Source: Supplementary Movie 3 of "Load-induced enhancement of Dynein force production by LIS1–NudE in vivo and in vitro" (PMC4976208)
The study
The authors use an optical trap (a focused laser that pulls a particle back to its centre) to oppose the movement of lipid droplets carried along microtubules by motor proteins, in living COS1 cells and with purified droplets, and test what regulators of the motor dynein do under load.

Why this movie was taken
It is one of a set of example movies of droplets in COS1 cells with the trap on; the caption mentions no siRNA, so the cells are presumably untreated. It is a single transmitted-light view (differential interference contrast, DIC), with no fluorescent marker. In DIC each lipid droplet has a light side and a dark side. A thin square outline is drawn on the image; the caption does not explain it or say which droplet is trapped. The printed clock runs from 18:31:28.72 to 18:31:55.31, about 26.6 s over 320 frames (about 0.08 s per frame on average). The caption gives a scale bar of 1 µm, but none is evident in the two frames seen.

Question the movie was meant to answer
How does a moving lipid droplet behave over time when a fixed optical trap opposes its motion?

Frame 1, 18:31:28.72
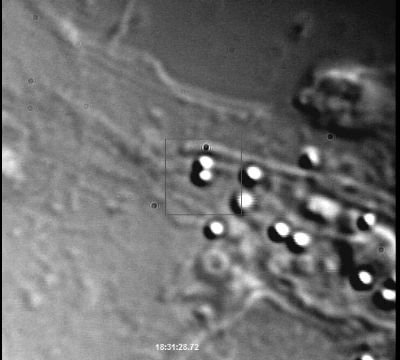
Lipid droplets in this COS1 cell are cargo for microtubule motors. Each is a neutral-lipid core enclosed by a phospholipid monolayer and surface proteins. From other work, dynein hauls droplets toward microtubule minus ends, usually near the nucleus, while kinesins pull outward; dynactin, LIS1 and NudE/NudEL tune how dynein holds on and pulls. The droplets' high refractive index gives them their strong light-dark DIC relief and also lets a laser trap grip them. Near its centre the trap acts like a spring: the farther motors drag a droplet, the harder it pulls back. The experiment asks whether the motors stall and hold, let go so that the droplet recoils, or pull again.

At the start, the cell holds about a dozen discrete droplets, several touching or closely paired, lying among fibrous and granular cytoplasm. They are concentrated on one side of the view, while the neighbouring thin, striated region is nearly free of them; the crowded side is probably nearer the cell centre, but no nucleus is identifiable. Microtubules and motors are not resolved. The outline encloses one touching pair and cuts across two other droplets. One of these has comb-like edges, possibly from motion between interlaced video fields, but a single frame cannot establish direction, motor engagement or which droplet is trapped.

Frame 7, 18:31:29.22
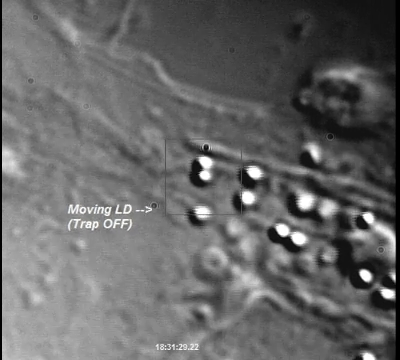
One lipid droplet is now travelling without trap load: the label names it the "Moving LD" and states that the trap is off. Starting just below the outline, it advances about one droplet diameter in half a second, on a fairly straight path without visible reversal, and reaches the outline's lower edge. Most neighbours barely shift, so stage drift or bulk cytoplasmic flow is unlikely; motors on a microtubule probably drive this run. The droplet heads toward the droplet-poor side. If the crowded side is nearer the nucleus, that would suggest kinesin, but without visible microtubule polarity dynein remains possible.

Transport is selective and local: an elongated body farther into the crowded region resolves into two droplets as one moves away from the other, probably an overlapping pair separating rather than a droplet dividing. The comb-edged droplet from the first frame shifts only slightly and then settles. This run gives an unloaded baseline, not yet a response to force.

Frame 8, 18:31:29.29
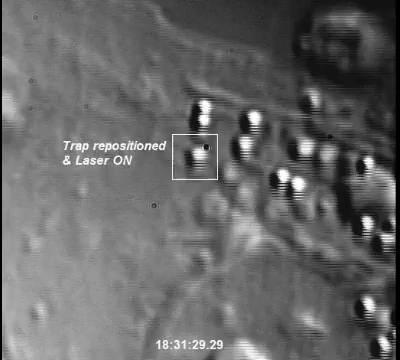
The droplet that was just running freely is now the one the trap will oppose: the label says the trap has been repositioned and the laser is on, and the new outline centres on this droplet. The whole cell jumps together in 0.07 s, with all the droplets and the surrounding cytoplasm displaced by nearly the same amount, so this is stage repositioning rather than transport. The comb edges on every droplet fit that rapid shift.

Measured against its neighbours, the runner keeps almost the same spacing from the touching pair ahead, so any motor-driven step is too small to separate from the blur. Its motors have therefore shown neither stalling nor detachment. If the outline marks the trap, the droplet starts near the centre, where the restoring force is close to zero; load should build only as motors pull it away. Whether they are still engaged is not yet known.

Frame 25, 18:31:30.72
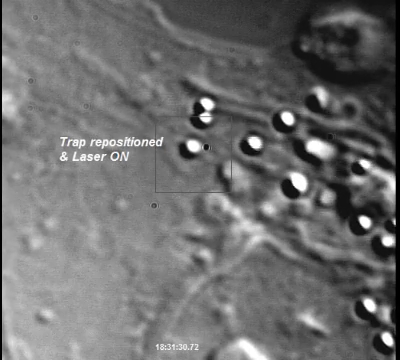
The lipid droplet under the trap has stopped making net progress. Compared with the touching pair ahead, it shifts by about half a droplet diameter within roughly 0.26 s of laser-on, then holds its place for more than a second. The shift continues its earlier heading, so the motors may have advanced until trap force matched their pull, but capture toward the trap centre would look similar. The hold therefore fits a stall, though motors that have let go of a trapped droplet remain possible. No clear recoil is visible.

Nearby transport continues, arguing against a general loss of motility. One droplet runs more than a diameter into the crowded region; its former partner first edges the opposite way, then reverses and follows, suggesting a change in which motors dominate. Two touching droplets deeper in converge until their outlines merge, probably overlapping at different depths, although fusion cannot be excluded.

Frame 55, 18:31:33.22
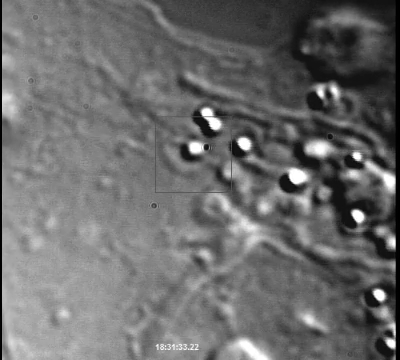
The trapped droplet's motors appear to lose their grip, ending a loaded hold with a recoil. Under the label "1st Try + end -->", which implies kinesin, the droplet creeps almost another tenth of its diameter along the heading of its earlier free run. Between 32.46 and 32.62 it then snaps back by nearly a fifth of its diameter, blurred midway, and the label is gone. The surrounding cytoplasm stays still, so the trap has probably pulled back a droplet whose motors detached; in other COS-1 work, droplets that fail to escape also fall back quickly to the trap centre (PMC6335402). The hold since laser-on was therefore probably a weak kinesin stall rather than simple capture. Plus ends would lie away from the crowded region, fitting a kinesin-driven free run.

Untrapped cargo moves much farther. One droplet travels over a diameter into the crowded region in about 1.5 s and stops against another. The droplet beside the trapped one advances the opposite way, toward it, by about half a diameter, so both directions remain active locally. Late on, the touching pair pivots within about 0.4 s as one member swings toward the crowded side while staying in contact, perhaps pulled by its own motors.

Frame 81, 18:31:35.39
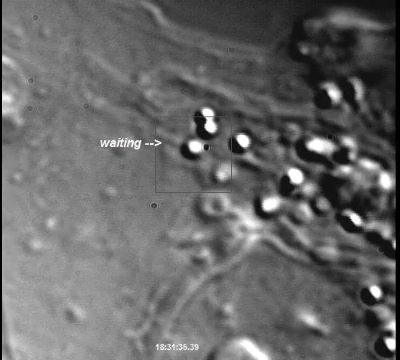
The trapped droplet's motors produce no clear new displacement for about two seconds, and the label "waiting" treats this as a pause between attempts. Because the droplet stays where its recoil left it, probably at the trap's balance point, it should bear little trap force, so this need not be a stall at high load. Its motors may have released the microtubule and not yet rebound, or may be attached without winning net movement; DIC cannot separate these.

Other droplets remain active. The touching pair partly reverses its earlier pivot while staying in contact, so that swing was not a sustained run. Near the dark, rounded structure, two overlapping droplets separate within about 0.7 s. In the crowded region, a small droplet closes on a larger one over roughly a second and ends touching or overlapping it. Another droplet there sharpens abruptly late on, probably by moving into focus.

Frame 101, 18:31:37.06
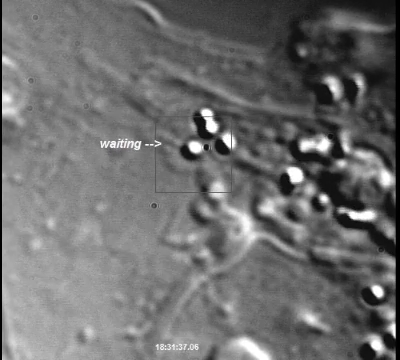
The trapped droplet's motors still produce no net movement, so the pause labelled "waiting" has lengthened by another 1.7 s. The droplet remains where its recoil left it, which cannot separate detached motors from attached ones that are failing to make headway.

The neighbouring droplet shows that motility persists close by. It stays put at first, then runs most of a diameter toward the trapped droplet within about 0.3 s and stops short of contact for the next second. This burst and halt fit a brief motor run ended by detachment, an obstacle or opposing motors. Attraction by the laser is less likely, because a trap's pull is short-ranged and the droplet does not continue to its centre.

Deeper in the crowded region, one droplet draws up to another and their outlines join late on, through contact or overlap; fusion is not established. A third droplet there blurs abruptly without clear lateral travel, probably leaving the focal plane, so some cargo movement occurs in depth.

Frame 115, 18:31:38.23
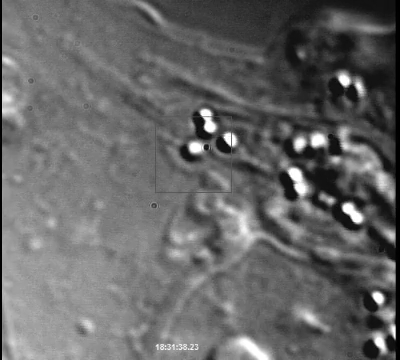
The trapped droplet's motors may be pulling again, but they win almost no ground. "2nd Try + end -->" marks a second plus-end attempt from 37.23 to 38.06. Its only trace is a flick of about a twentieth of a diameter at 37.96, in the direction of the first attempt, undone by the next image as the label ends. Kinesin may have bound and released before building much displacement, though so small a flick is barely above jitter. The neighbouring droplet slips back about a tenth of its diameter toward the crowded side, so attraction by the laser looks even less likely.

Untrapped cargo still moves. The two droplets whose outlines had joined separate within about half a second, so they had overlapped or touched rather than fused. Farther off, a droplet closes most of the gap to its partner, fastest at the end. Another appears beside a stationary droplet within 0.2 s, probably rising into focus or emerging from beneath it.

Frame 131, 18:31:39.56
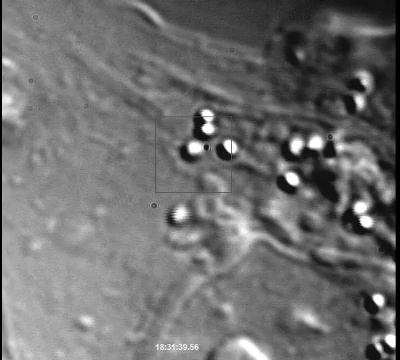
The trapped droplet's motors make another brief outward pull and lose it. During "3rd Try + end -->", which lasts from 38.56 to 39.40, the droplet stays at rest until about 39.2, moves out by roughly a tenth of its diameter along the heading of its free run, and drops back at 39.46, just as the label ends. The surroundings shift slightly at that moment too, but chiefly in another direction, so part of the return is probably a real recoil. A short-lived kinesin engagement fits, though DIC cannot show the motor.

An untrapped droplet shows what successful transport looks like. It leaves its overlapping partner, runs about two diameters farther into the crowded region in 0.9 s, then joins another pair. Its partner barely moves, so a motor-driven run is more likely than local flow. It heads the opposite way to the labelled plus-end tries, so dynein is the likelier motor, and contact or an obstacle may end the run.

Farther off, two droplets overlap, swing around each other and separate, again without fusing. Near the bright junction of cell edges, a blurred body sharpens into a droplet while moving nearly a diameter toward the trapped group, probably rising into focus. The trapped droplet's neighbour drifts about a third of its diameter sideways, without approaching it.

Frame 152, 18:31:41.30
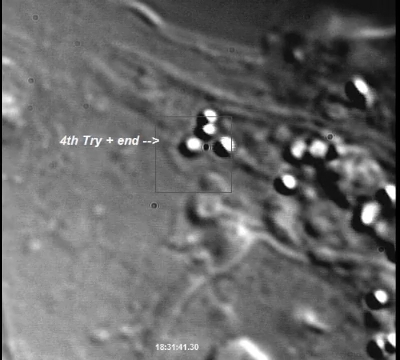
The trapped droplet's motors appear to be holding it out against the trap in a fourth plus-end pull. At about 40.3 the droplet shifts abruptly away from its resting place, then creeps on until it sits about a sixth of its diameter out, broadly along the heading of its free run. Nearby cytoplasm hardly moves, so drift is unlikely. "4th Try + end -->" appears only at 41.07, after the displacement began. Kinesin under load would fit, but the touching pair lies against the droplet on that side, so contact could also draw it along. Its neighbour moves about a quarter diameter toward the crowded region, then slips back within half a second, as a brief engagement and release might look.

Deeper in the crowded region, the cluster that the earlier runner joined resolves into three droplets. One leaves farther inward, covering more than a diameter in about a second, so contact does not necessarily end transport. The other two converge until they overlap, as do two droplets elsewhere; fusion remains unproven. The droplet near the bright junction of cell edges vanishes within 0.34 s, and a blurred body later appears beside its position, probably the same cargo now out of focus.

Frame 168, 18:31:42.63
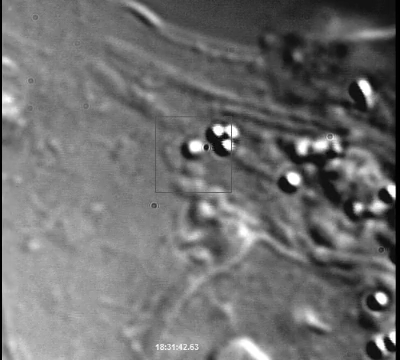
The trapped droplet's fourth plus-end pull ends in a recoil. The droplet edges out to about a fifth of its diameter, then drops back nearly all the way between 41.47 and 41.57 and stays there. The cytoplasm around it does not move with it, so the trap has probably recovered a droplet whose kinesin let go. The touching pair begins to swing away about 0.2 s earlier, so a broken contact could also have freed it. The label is gone by 41.97.

The pair itself makes real progress. One member meets the trapped droplet's neighbour within 0.3 s, the three hold a line for about 0.7 s, then the pair swings toward the crowded region within 0.4 s into a compact cluster. The pair's centre travels about one droplet diameter, away from the trapped droplet, which argues against laser attraction. The direction suits dynein pulling one member while contact drags or pivots the other.

Deeper in, the two overlapping droplets separate again, so they had not fused.

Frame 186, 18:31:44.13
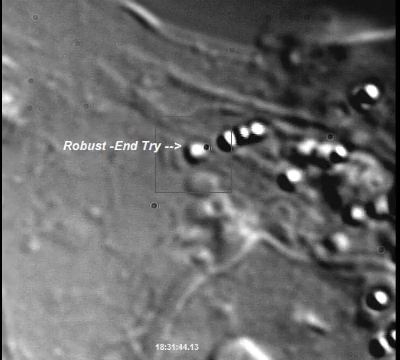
The trapped droplet may be entering a dynein-driven pull, but it has gained little ground. It stays at rest for about a second, then moves roughly a sixth of its diameter obliquely toward the crowded region as "Robust -End Try -->" appears at 43.73. The minus sign implies dynein, and the direction is roughly opposite to the plus-end tries and to the first free run. So far the displacement is no larger than those tries reached, but it grows steadily rather than flicking out and back.

The neighbouring compact trio shows stronger transport. Its outer member pulls toward the crowded region within about 0.3 s, then creeps on, covering more than a diameter overall, while the innermost stays nearly in place and the trio unfolds into a touching line. By the label's polarity the leader's motors are probably dynein, drawing out the chain while contact or tethering slows it.

Farther in, another droplet sharpens, probably rising into focus.

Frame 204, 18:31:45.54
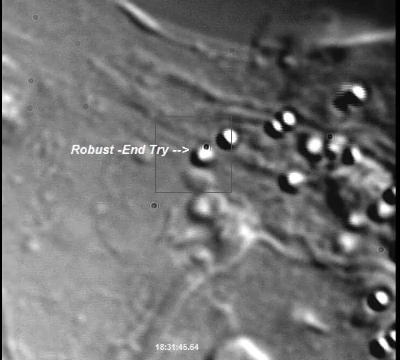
The trapped droplet is now being pulled convincingly away from its resting place, probably by dynein, as "Robust -End Try" implies. It creeps at first, then covers most of its nearly half-diameter advance toward the crowded region in the last half second, while its neighbour hardly moves, so general drift is unlikely. It now stands more than half a diameter from where it rested, well beyond any plus-end try. Opposing force should rise with this displacement; speeding up under growing load could mean more dyneins sharing it, or slack being taken up. It has neither stalled nor recoiled by 45.64 on the printed clock.

By the label, minus ends lie toward the crowded side, so motors that usually gather cargo near the cell centre would pull this way.

The touching line breaks: its two outer droplets run together about one and a half diameters into the crowded region, fastest initially, leaving the innermost behind, so any link to it was weak. Deeper in, an overlapping pair becomes distinct and shifts the opposite way, so transport remains bidirectional.

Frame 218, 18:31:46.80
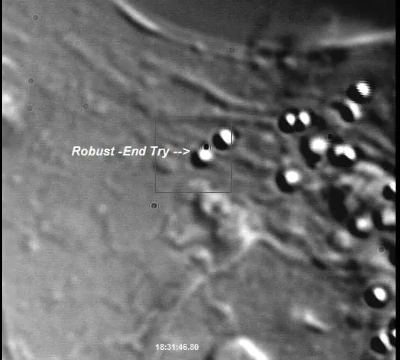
The trapped droplet's motors climb a little farther and then seem to reach a loaded stall, still labelled "Robust -End Try". The droplet gains about another fifth of its diameter by 46.40, standing about three-quarters of a diameter from its resting place, and holds there for roughly a quarter of a second. Between 46.64 and 46.74 it slips back by about a tenth of its diameter and holds again, while its neighbour does not move. If motors had let go altogether, the trap should have brought it home, so dynein probably remains attached, and one member of a team letting go or stepping back could explain the slip; tethering or obstruction could also hold it. This contrasts with the plus-end tries, which built at most a fifth of a diameter.

Unloaded transport continues: the outer pair that broke from the line advances another two-thirds of a diameter into the crowded region, mostly between 46.24 and 46.64, while pivoting in contact. Farther in, two overlapping droplets separate within about 0.2 s, while a blurred one sharpens, probably rising into focus, and overlaps another.

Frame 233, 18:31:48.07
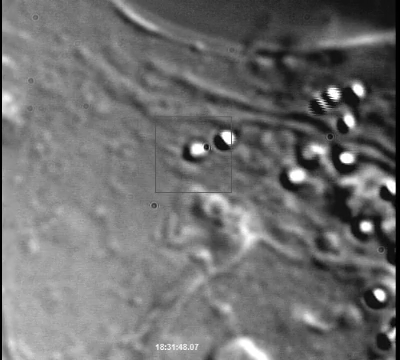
The trapped droplet's dynein has probably let go, ending the loaded stall. Between 46.80 and 47.24 the droplet moves back about half its diameter, nearly all of it between 46.97 and 47.14; it is caught blurred and partway at 47.07 as "Robust -End Try" is gone. Its neighbour hardly shifts, so this is not general drift. A fast return that stops near the earlier resting place is the recoil expected when motors release under load, and it argues that motors, rather than an obstacle, had held the droplet out. Kinesin could have pulled it back, but would be less likely to stop there. The droplet halts about an eighth of its diameter short and stays there for over 0.8 s, so a motor or tether may still hold it slightly toward the crowded region. The return takes more than one frame, perhaps through cytoplasmic drag or stepwise release by several motors.

The touching pair, unloaded, creeps until 47.64, then runs about a diameter farther into the crowded region, still in contact, and draws up to another droplet. Deeper in, one droplet blurs, probably leaving focus, and two overlapping ones become indistinguishable; fusion is unproven.

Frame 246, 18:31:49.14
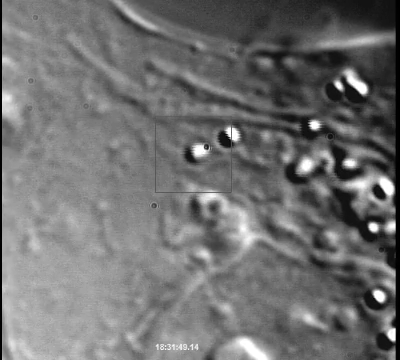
The trapped droplet's motors seem to start a second, weaker pull toward the crowded region, with no label to mark it. From about 48.2 the droplet creeps a further sixth of its diameter along the path of its strong pull, reaching nearly a third of a diameter from its original resting place by 49.07. At 49.14 it is blurred and already moving back, so the grip is probably failing. The direction suits dynein rebinding within about a second of its release, perhaps as fewer motors. Its neighbour edges about a quarter diameter toward the crowded region, mostly in the last 0.3 s, but along a different line, so the two are not simply drifting together.

The touching pair runs about one diameter in the same direction within 0.34 s and reaches the third droplet. The trailing member then nearly stops while the leader overlaps the third until their outlines join; fusion remains unproven. Meanwhile a nearby droplet, almost still until about 48.4, travels roughly one and a half diameters the opposite way along the striated fibres, and is still blurred by motion at the end. By the label's polarity, dynein probably drove the pair and kinesin this droplet, so opposite transport runs side by side.

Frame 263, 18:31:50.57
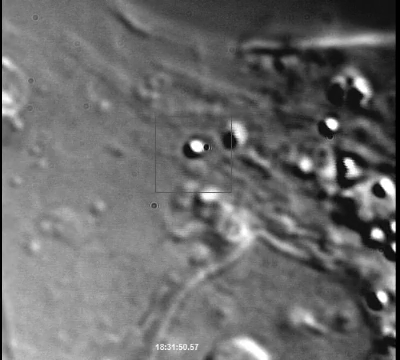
The trapped droplet's weak pull ends in another recoil. Between 49.07 and 49.31 the droplet returns about a quarter of its diameter away from the crowded region, most of it by 49.24, and comes to rest close to where it sat before either minus-end pull. The surroundings stay still, so dynein has probably released again and the trap has brought the droplet home. It then holds, with no "Try" label and no new pull, its motors unbound or bound without headway.

Unloaded transport changes direction nearby. The droplet that ran outward along the fibres has stopped by 49.41, then creeps back most of a diameter toward the crowded region, fastest after 50.07. By the label's polarity, dynein has probably taken over from kinesin.

Another droplet deeper in fades by 49.64 while surrounding fibres stay sharp, so it probably moved in depth. It reappears as the focal plane shifts through the whole cell after 50.07, consistent with cargo at another level. The neighbour blurs during that shift, so its small displacement is uncertain; the trapped droplet stays sharp, as expected if the trap carries it with the focus, though some untrapped droplets do too.

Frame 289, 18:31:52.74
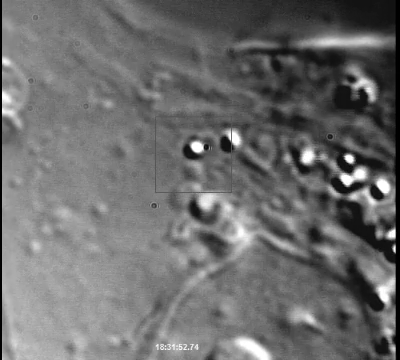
The trapped droplet's motors start no new loaded pull, more than three seconds after its last recoil. It stays within jitter of its resting place, and no "Try" label returns. Motors do work elsewhere in this cell, so the quiet spell probably reflects chance or slow rebinding on this droplet, though silent attachment remains possible.

The droplet that ran outward and then crept back waits until about 51.31, then moves, blurred, toward the nearby cluster. It covers between one and two diameters in roughly a second and comes up against the others. Dynein remains the likely driver by the label's polarity, but the last step is hard to trace among overlapping droplets. By 51.64 the joined outlines beside it have resolved into separate droplets, so those had overlapped rather than fused.

The trapped droplet's neighbour sharpens by 51.64, and a body near the bright junction of cell edges sharpens by 52.74. Fibre detail changes too, so refocusing could explain both.

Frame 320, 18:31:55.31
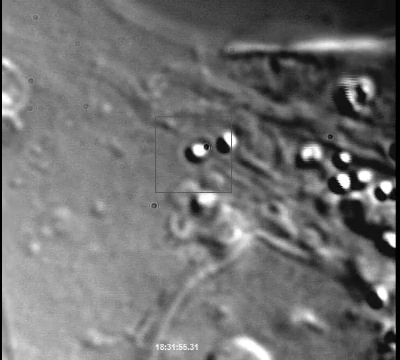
The trapped droplet ends the movie with at most the start of another weak pull. It stays at rest until about 53.6, then creeps about a sixth of its diameter toward the crowded region by the end, the same direction and size as its earlier weak pull. Dynein may have rebound, but there is no "Try" label and no recoil before the movie stops, and its neighbour shifts by a similar amount, so cytoplasmic jostling could account for it.

Untrapped droplets keep rearranging. In the crowded region an overlapping pair parts by nearly a diameter by 53.58, then slips partly back, as brief motor engagement or elastic recoil of the surroundings could produce. The blurred droplet beside them gains a second lobe from about 54.08, probably another droplet emerging from overlap. A farther cluster changes shape and is comb-edged at the end, so it is moving quickly.

Across the movie, the labelled plus-end tries moved the droplet at most about a fifth of its diameter, and the first, third and fourth ended in abrupt returns. One probable dynein pull reached about three-quarters of a diameter and released, and a second, weaker one followed. The droplet never escaped the trap. One droplet cannot show that this difference is general.

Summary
Lipid droplets in this COS1 cell are moved along microtubules, probably by kinesin outward and dynein inward, while a laser trap pulls one droplet back toward its centre. That droplet ran freely away from the crowded region until about 29.22 (seconds after 18:31), and the trap came on at 29.29. It soon stopped, held slightly outward of its later resting place, and snapped back by nearly a fifth of its diameter between 32.46 and 32.62, ending the first labelled plus-end try. The second try left only a flick near the jitter; the third reached about a tenth of a diameter and the fourth about a fifth before abrupt returns at 39.46 and 41.57. A labelled minus-end try from 43.73 carried it about three-quarters of a diameter toward the crowded region by 46.40. It held, slipped slightly, and recoiled at 46.97–47.14. A second, unlabelled inward creep ended in a recoil by 49.31. It then rested, with only a slow inward creep at the end, and never escaped. Meanwhile, untrapped droplets ran, paused, reversed, overlapped and separated. Motor identities rest on the printed labels and directions, because neither motors nor microtubules are visible.

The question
The movie answers this for one droplet. Under opposing force it cycles: it moves out from a resting place, holds or creeps, then drops back quickly, usually within one to three frames, and waits. The returns at 32.62, 41.57, 47.14 and 49.24 are much larger than the frame-to-frame jitter, and the surroundings do not move with them, which favours motor release under load over drift. Outward pulls gained at most a fifth of a diameter; the strong inward pull gained about three-quarters. The second and third tries are close to jitter or coincide with a slight shift of the surroundings, and contact with the touching pair may have contributed to the fourth. At rest, for example at 35.39, motors could be unbound or attached without headway. Without trap stiffness or a force trace, stall force and motor number remain unknown, and one droplet cannot establish a general rule.

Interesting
First, the droplet ran outward before trapping, yet its strongest pull was inward. Load may favour a dynein team once kinesin fails, or this may be chance. In COS-1 cells, minus-end force and persistence grow over repeated attempts while plus-end values stay constant (PMC6335402); here the second inward pull was weaker and shorter than the first, so this movie alone does not show that growth. The reversal is fairly sure; its cause is a guess. Force traces from many droplets, with dynein or kinesin inhibited, would test it.

Second, touching droplets travel together and later part: the outer pair left the line by 45.64 and was still together at 48.07. Contact or a tether may let one droplet's motors tow another. Joint travel is clear; physical linkage is uncertain. Fast 3D imaging of labelled droplet surfaces, or trapping one member, would test it.

Third, droplets moved in opposite directions side by side around 48.4–49.14, and the outward one reversed by 50.57. Direction may be set droplet by droplet, though mixed microtubule polarity could contribute. Confidence is moderate; imaging droplets with labelled microtubules and EB1 would separate these.

